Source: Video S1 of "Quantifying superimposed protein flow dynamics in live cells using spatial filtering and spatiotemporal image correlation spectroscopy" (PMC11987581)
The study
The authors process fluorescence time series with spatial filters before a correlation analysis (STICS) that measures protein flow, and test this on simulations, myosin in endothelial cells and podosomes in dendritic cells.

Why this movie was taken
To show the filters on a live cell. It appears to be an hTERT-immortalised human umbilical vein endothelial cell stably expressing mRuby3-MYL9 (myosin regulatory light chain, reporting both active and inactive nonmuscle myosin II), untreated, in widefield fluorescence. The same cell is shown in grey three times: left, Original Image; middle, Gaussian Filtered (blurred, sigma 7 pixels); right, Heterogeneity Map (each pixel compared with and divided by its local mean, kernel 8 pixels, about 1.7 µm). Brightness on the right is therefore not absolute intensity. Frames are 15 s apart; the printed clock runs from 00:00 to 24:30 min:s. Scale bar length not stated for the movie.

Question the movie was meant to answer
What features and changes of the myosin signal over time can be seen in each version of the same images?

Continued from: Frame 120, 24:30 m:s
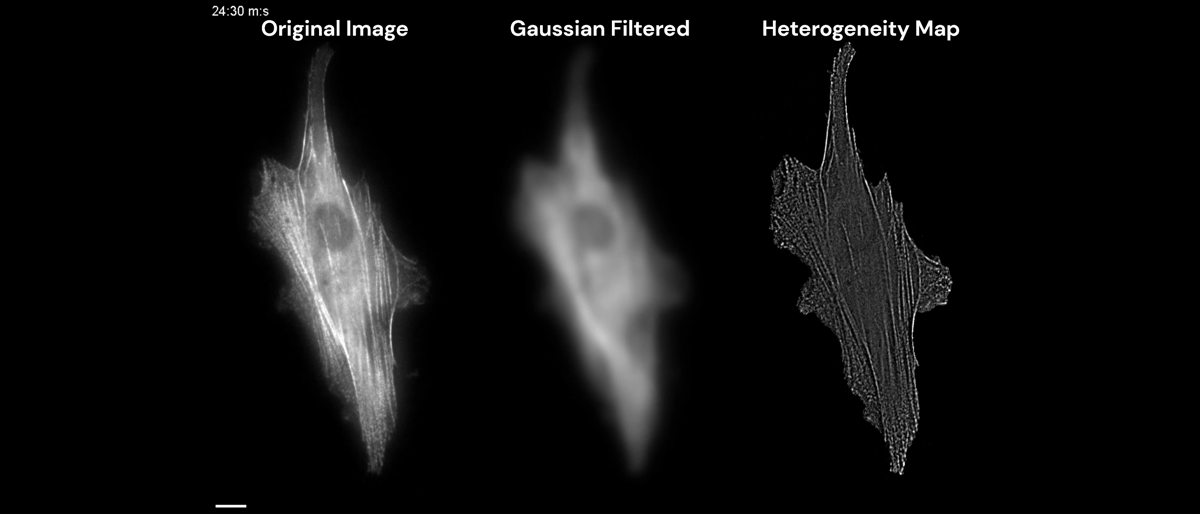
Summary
This endothelial cell balances adhesion-anchored actomyosin contraction against spreading at its margins, probably driven by actin polymerisation. MYL9-rich stress fibres run along its axis and line its inward-curved edges throughout. The nucleus-proximal end retracts by 02:00, leaving probable retraction fibres, then re-extends by 05:00. It merges partly with a neighbouring lamella into a broad front by 11:00, loses that front's outer corner from about 14:00, lengthens at its tip until about 20:30, and is a slender tongue by 24:30. Along the flanks, a MYL9-poor lamella emerges around 08:30 to 09:00, becomes a triangle and collapses by 20:30; new lamella regrows there from 21:45. Across the cell, lobes start small by 12:15 and 14:30 and spread widely from 13:00 and 15:45, and MYL9 puncta and then lines fill the lamella beside the nucleus. Bundles on this flank brighten from 22:30 to 23:45. Adhesion turnover probably decides which sites hold or yield. The cell's spread area stays within about 10% throughout, so ground lost at one margin is regained at another. The nucleus first drifts toward the nucleus-proximal end, then moves back by about half its own length, ending a third of its length nearer the narrow end; the cell reshapes without clear translocation.

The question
The movie answers this partly. The original shows fibres, diffuse signal and nuclear exclusion together, with the bright body overshadowing thin margins. The Gaussian version keeps slow, broad changes: the signal rise during retractions (02:00 and 16:30), the dim ovals, fading at the narrow end between about 16:00 and 20:00, and the bundle band at 24:30. It loses puncta and individual fibres. The heterogeneity map suppresses thickness and most nuclear contrast, revealing puncta and fibres in dim lamellae (00:00, 11:00, 19:00), their alignment into lines (08:15, 24:30), and thin new sheets before the original shows them clearly (14:30), but hides absolute gain or loss of myosin. Total signal falls about 10% over the movie, probably by bleaching, so only larger local changes say anything about myosin. Flow speeds, directions and myosin activity are not shown; those require STICS vectors and activity markers.

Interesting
1. A second dim oval lies toward the narrow end, crossed by fibres, but loses its outline by 15:45 while the nucleus stays sharp. A thin region or a vacuole is therefore more likely than a second nucleus. I am fairly but not fully sure; live DNA staining and confocal sections would decide.

2. Lamella regrows along the spikes left by retraction (05:00 and after 21:45). Surviving adhesions could act as a short-term memory of former territory. In other cells, retraction fibres are anchored by integrins, and their remnants have been linked to spatial memory; related non-canonical adhesions can turn back into focal adhesions for respreading (PMC10920918). The repeated pattern is visible, but the cause here is only moderately likely. Image paxillin and actin together, then cut individual fibres by laser and ask whether regrowth there fails.

3. MYL9 puncta precede lines in several lamellae. In other cells recovering from myosin inhibition, accumulating myosin II filaments help turn thin precursor bundles into stress fibres (PMC3396643), which fits. Bright MYL9 spots also mark the sites of three flank lobes early on, but a curved rim forms only in two, and in one of these after a thin sheet has already spread. These accumulations may be folded membrane or recruited myosin. I am fairly confident of the puncta-to-line order, less so of the mechanisms. Track myosin filaments with actin and adhesion markers by TIRF, with and without ROCK inhibition, and ratio MYL9 to a volume marker in the rims.

